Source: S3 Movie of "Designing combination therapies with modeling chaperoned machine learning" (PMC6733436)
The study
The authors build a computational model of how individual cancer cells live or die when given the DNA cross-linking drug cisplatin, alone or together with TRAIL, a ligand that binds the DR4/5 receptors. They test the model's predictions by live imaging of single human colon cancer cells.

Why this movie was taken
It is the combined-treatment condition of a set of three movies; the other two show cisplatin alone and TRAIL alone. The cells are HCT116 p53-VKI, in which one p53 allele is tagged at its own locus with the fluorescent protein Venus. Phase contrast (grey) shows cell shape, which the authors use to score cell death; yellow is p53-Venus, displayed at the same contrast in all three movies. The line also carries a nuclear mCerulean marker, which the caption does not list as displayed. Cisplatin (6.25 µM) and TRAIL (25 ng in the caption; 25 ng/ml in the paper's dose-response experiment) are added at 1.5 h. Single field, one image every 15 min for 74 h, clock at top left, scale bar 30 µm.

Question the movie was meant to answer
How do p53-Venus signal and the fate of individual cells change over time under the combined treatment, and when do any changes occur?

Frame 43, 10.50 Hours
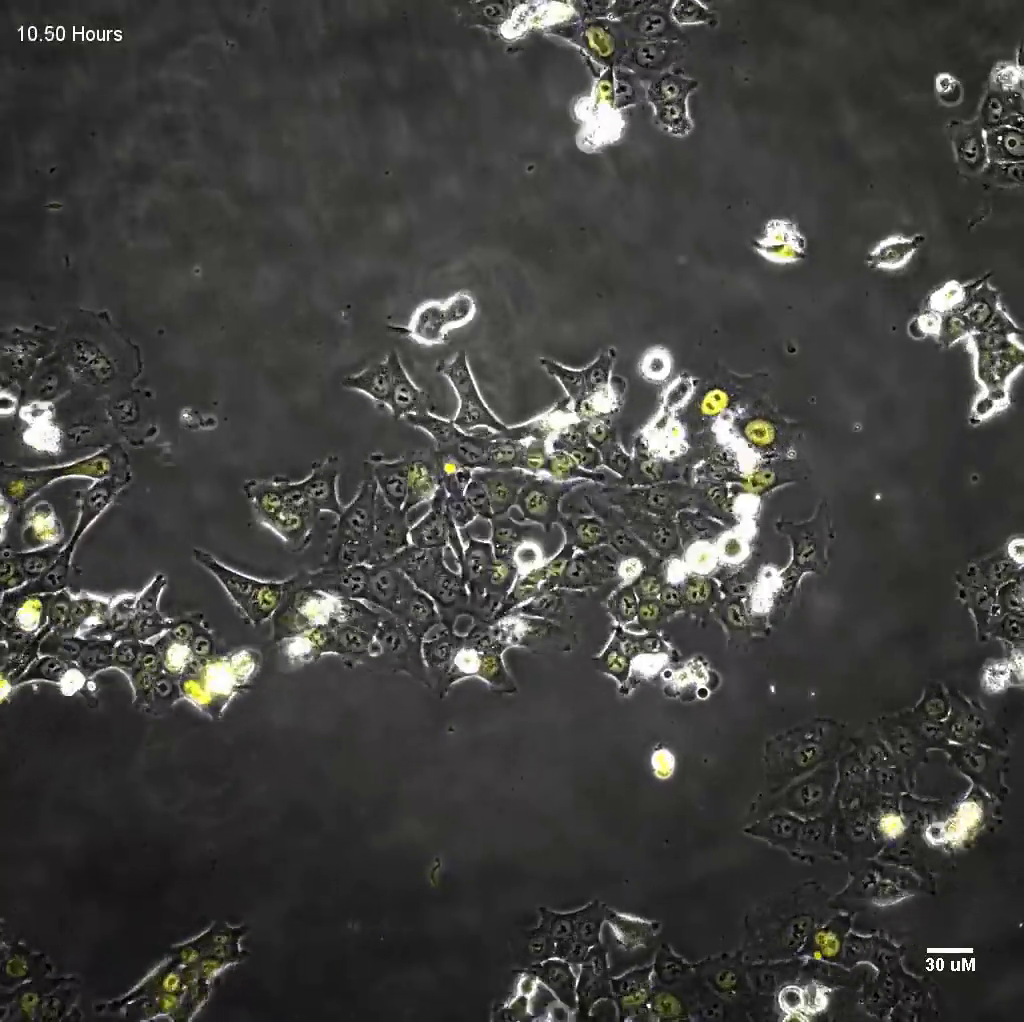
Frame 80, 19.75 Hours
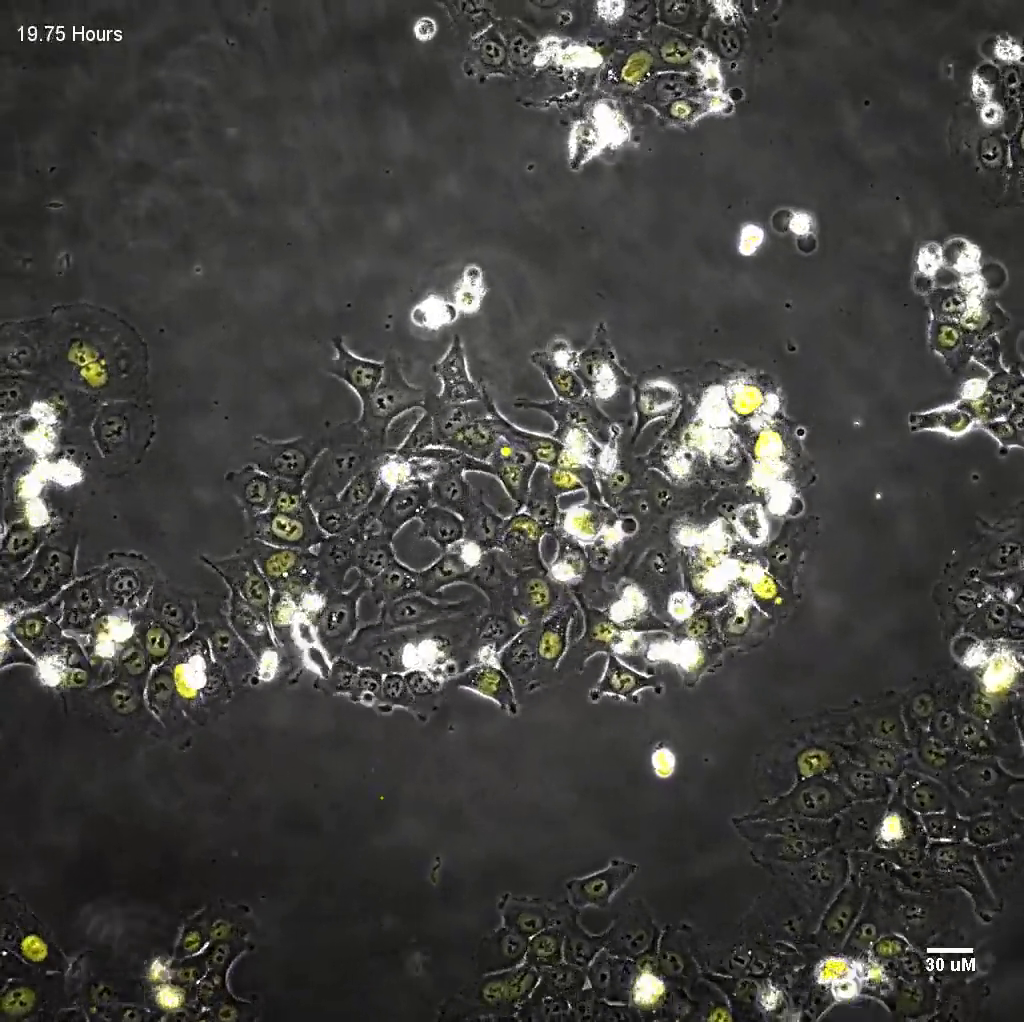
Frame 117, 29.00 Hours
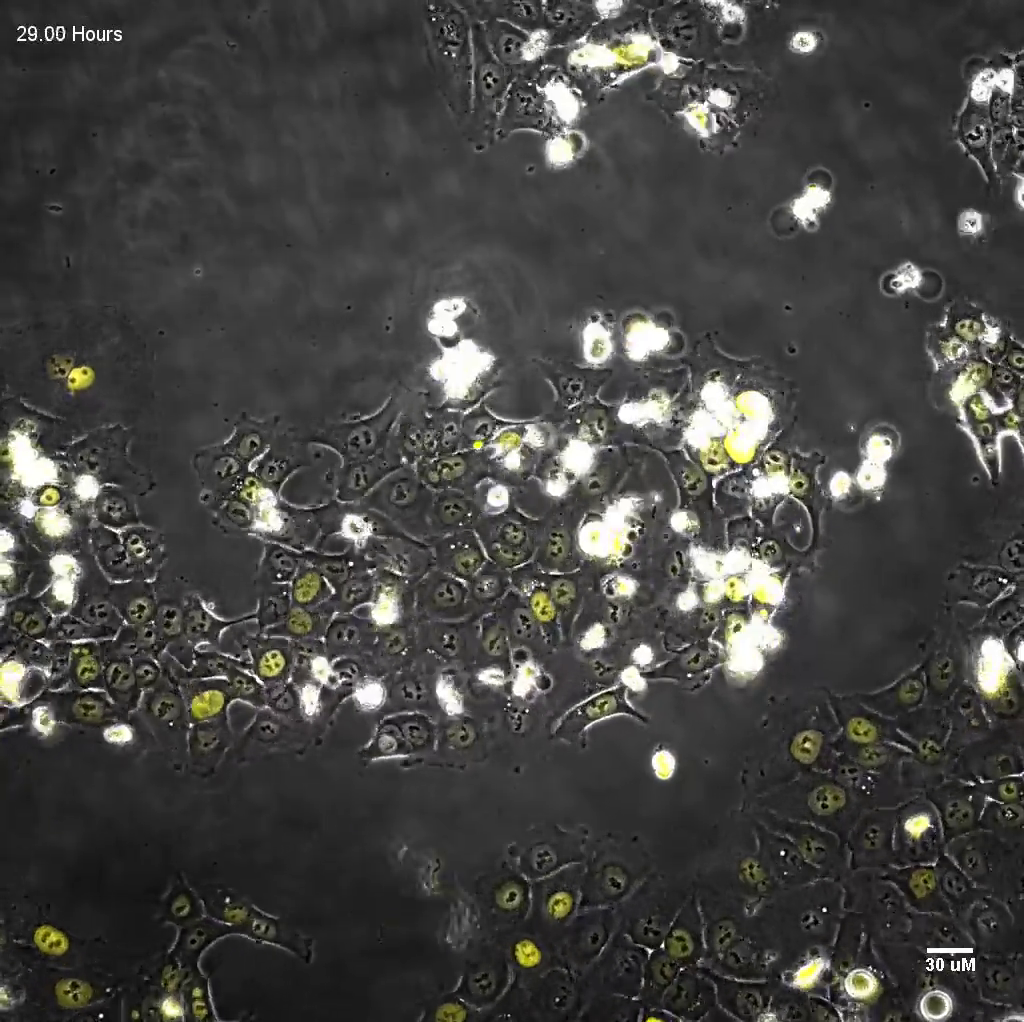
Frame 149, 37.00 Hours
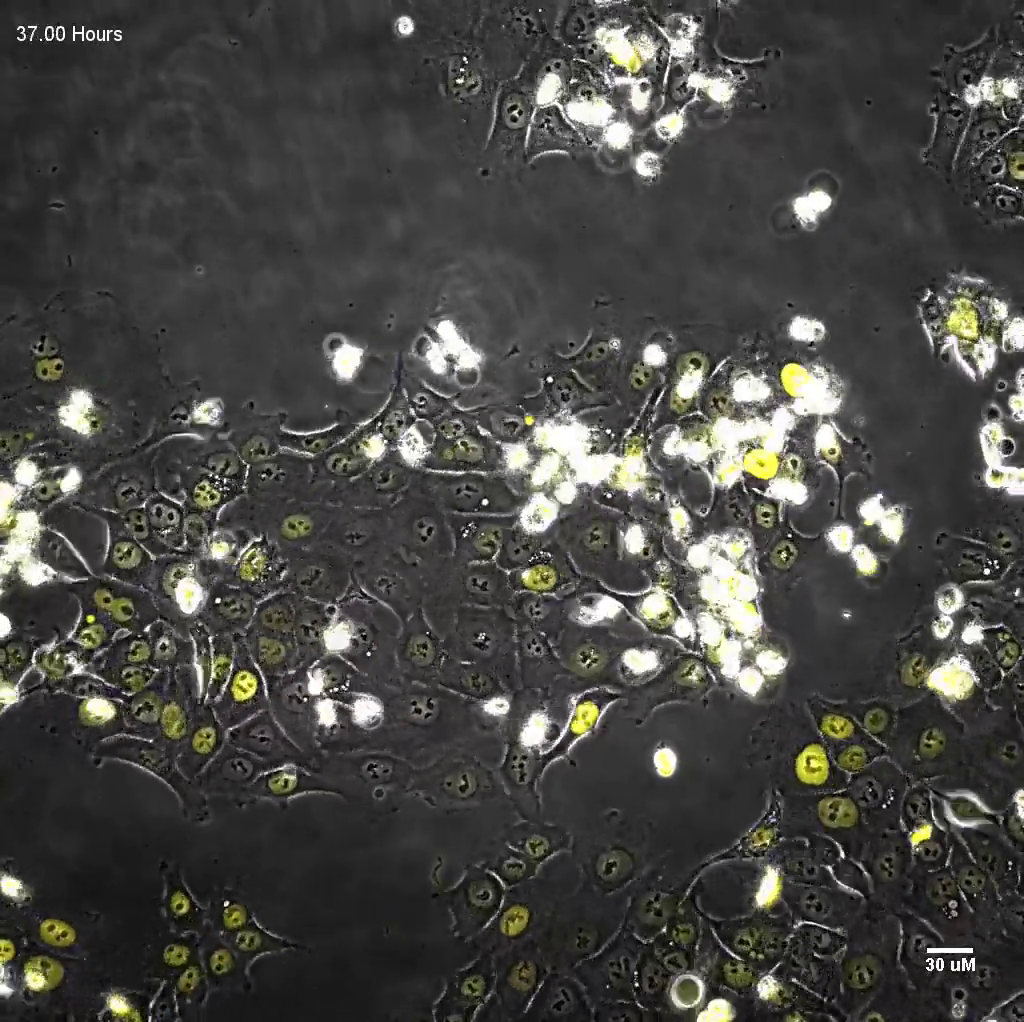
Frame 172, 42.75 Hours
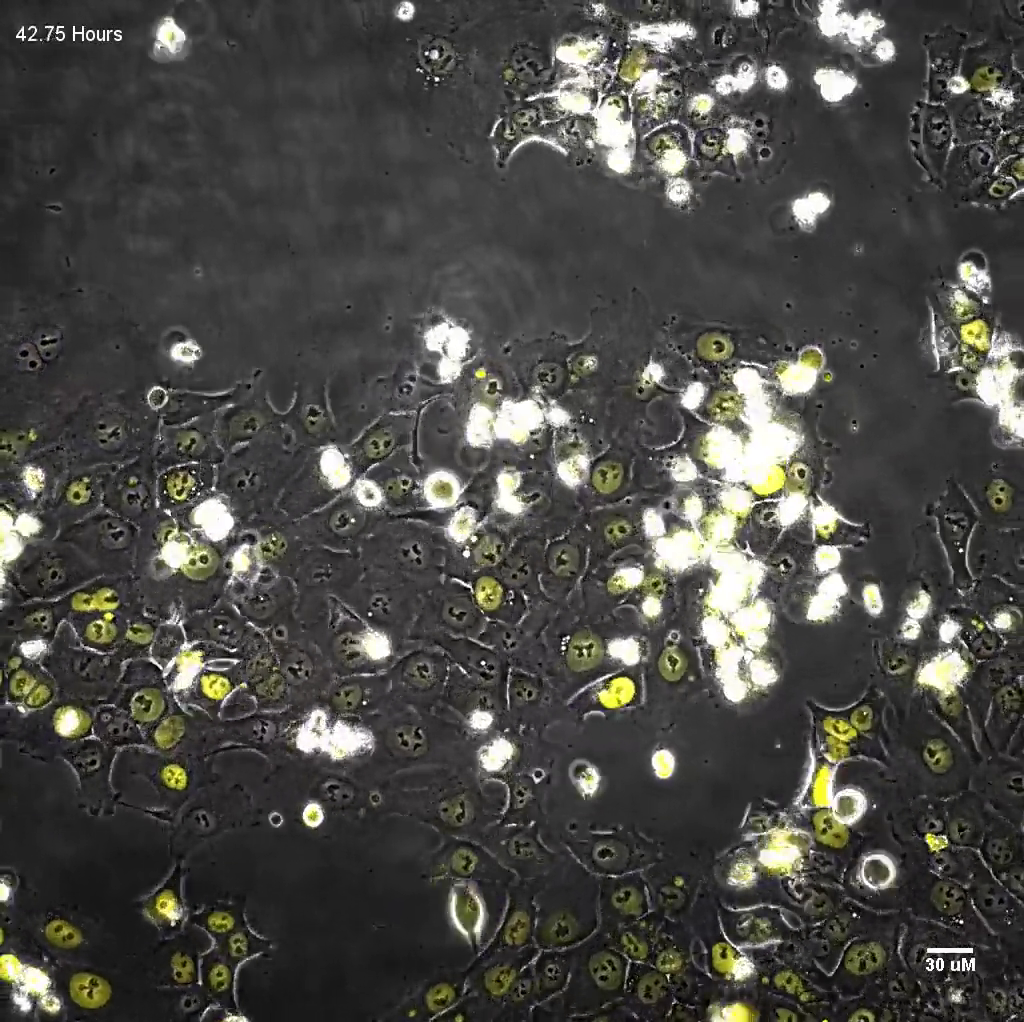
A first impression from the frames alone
Two apparently co-cytoplasmic nuclei raise and lose p53-Venus out of step. Seen: one nucleus brightens ahead of the other from about 12 h. At about 25-27 h the signal peaks and one nucleus then fades well before the other, which plateaus and drops to near background by about 42.75 h. The cell stays spread and its nucleoli stay sharp, so loss of focus is unlikely. Known: cytoplasmic p53 and MDM2 should be shared within one cell. Inference: if this is truly one binucleate cell, each nucleus controls p53 separately, through its own lesion load, import/export or local MDM2 degradation. It could also be two closely apposed cells with an unseen border. The fall itself is unusual here, as most survivors keep or raise p53.

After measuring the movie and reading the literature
Two touching nuclei lose p53 hours apart
In one pair of touching cancer-cell nuclei given cisplatin and TRAIL, the tumour-suppressor p53 rises and fades hours apart in the two nuclei, but the movie cannot show whether they share one cell.

At the left edge of the combined-treatment movie, two nuclei sit pressed together in a very flat, spread region. The first reader said that they raise and lose p53-Venus out of step. The pixels confirm this for this one pair. The lower-right nucleus (B) leaves background at about 10.75 h; the upper-left one (A) follows about three hours later. They then climb in a fairly steady ratio to peaks at about 24 h (A) and 26 h (B). A fades to half by about 28 h and is almost dark at 32 h while B still holds over 60% of its peak. B halves at about 33 h, pauses, and is near background by 43 h.

This is not focus, since edges and nucleoli stay sharp. It is not bleaching, because the field brightens. Saturation touches a minority of B's pixels near its peak. Compression distorts B's last drop, but after the codec refresh at frame 179 both nuclei are truly grey.

Whether this is one cell is the crux, and the tests that would decide, a membrane marker and mCerulean, are not available in the movie. The nuclei keep 24 +/- 2 px apart for 37 h while travelling about 209 px and turning about 120 degrees. A straight seam divides them, and one smooth lamella surrounds both from about 8 h, with no border running from the seam at times when a neighbour's border is visible. Against this, at 3-7 h the outline has a cusp between two lobes, one around each nucleus, and a faint line could be a border. Later, borders between certainly separate flat cells disappear in phase. Four comparison pairs or lobed nuclei stay nearly matched, median ratio about 0.8, so the out-of-step loss is 1 of 5. I put one binucleate cell at about 50% and two apposed cells at about 45% (inference). Lesion load, MDM2 and transport are untested.

Fig 4 of the paper shows the experiment without remarking on nuclei within one cell; Fig 4C shows p53 rising and dimming in a surviving cisplatin-treated cell, so the fall alone is ordinary. The nearest paper opened reports uneven p21-GFP build-up across compartments of multinucleated RPE1 cells (PMC8035210). What would be new is p53 leaving one nucleus hours before its partner; ten searches found no such report, which is limited evidence. A direct test is p53-Venus with a membrane dye and mCerulean in cytochalasin-made binucleate cells after cisplatin.

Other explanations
1. Two closely apposed cells with an unseen border, each with its own p53 pulse (about 45%, inference). For: early cusp and two lobes; ordinary cell-to-cell p53 variation suffices; 4 of 4 comparison pairs are nearly matched. Against: 37 h of pressed nuclei moving and turning together inside one smooth outline. A special form is two cells that fuse at about 7-8 h, when the cusp disappears; the movie cannot show fusion.
2. Focus or height change (<3%): nucleoli stay sharp and the nuclei lie side by side in one plane.
3. Compression, saturation or display (<3% as the cause): these affect only B's last step and slightly B's peak. The split lasts many hours at large amplitude.
4. Envelope rupture or failed import in A: a possible mechanism inside one cell, untested without mCerulean. A fades over about 4-5 h without a visible cytoplasmic flash.
5. Bleaching or lamp change: excluded by brightening elsewhere in the same frames.

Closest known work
Nearest: PMC8035210 (opened; Hart et al. 2021). In multinucleated RPE1 cells after CENP-E inhibition, live p21-GFP rises at different rates and to different amounts in different compartments of one cell (n = 3 cells), with uneven RNA Pol II marks. Same: unequal build-up of a p53-pathway protein in nuclei sharing a cytoplasm, by time-lapse. Different: p21 not p53, mitotic error not cisplatin, fragmented nuclei. Left as new, if this is one cell: p53 itself, and its loss from one nucleus about 5 h before the other.
PMC13486072 (opened, passages): sister nuclei of cytochalasin-B binucleate U2OS cells have correlated but not identical 53BP1 and gamma-H2AX focus counts after 2 Gy. Same: damage response differs between nuclei of one cell. Different: fixed cells, foci, no p53 level.
PMC11755469 (abstract only): neighbouring mononucleate cells can be mistaken for a binucleate cell, the main rival here.
PMC11965341 (abstract only): p53 oscillations vary between single cells, which covers the two-cell explanation.

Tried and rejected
Focus, saturation, codec chroma refresh, bleaching and global brightness: none explains the split. Origin of the pair in frames 1-44: no division seen; one cell or two at the start is unresolved. Repeats among touching pairs: D drifts apart (separate cells); H is two separated nuclei not shown to share a cell; G was unequal (0.61-0.70) but beside debris and not clearly one cell, so it is excluded though it leans towards inequality. C, E, F and I were the comparisons; isolated unequal readings were 0.38 (F, frame 226) and 0.41 (C, frame 212, faint). First-pass positions in a check were poor for C, E and F (down to 0.24) and were re-measured in a check. The automatic chroma-jump detector failed (median zero); the frame 179 refresh was read from pixel values. Spots are hand placed. E may be a three-lobed nucleus. None of the comparison pairs is proven to share a cytoplasm either.

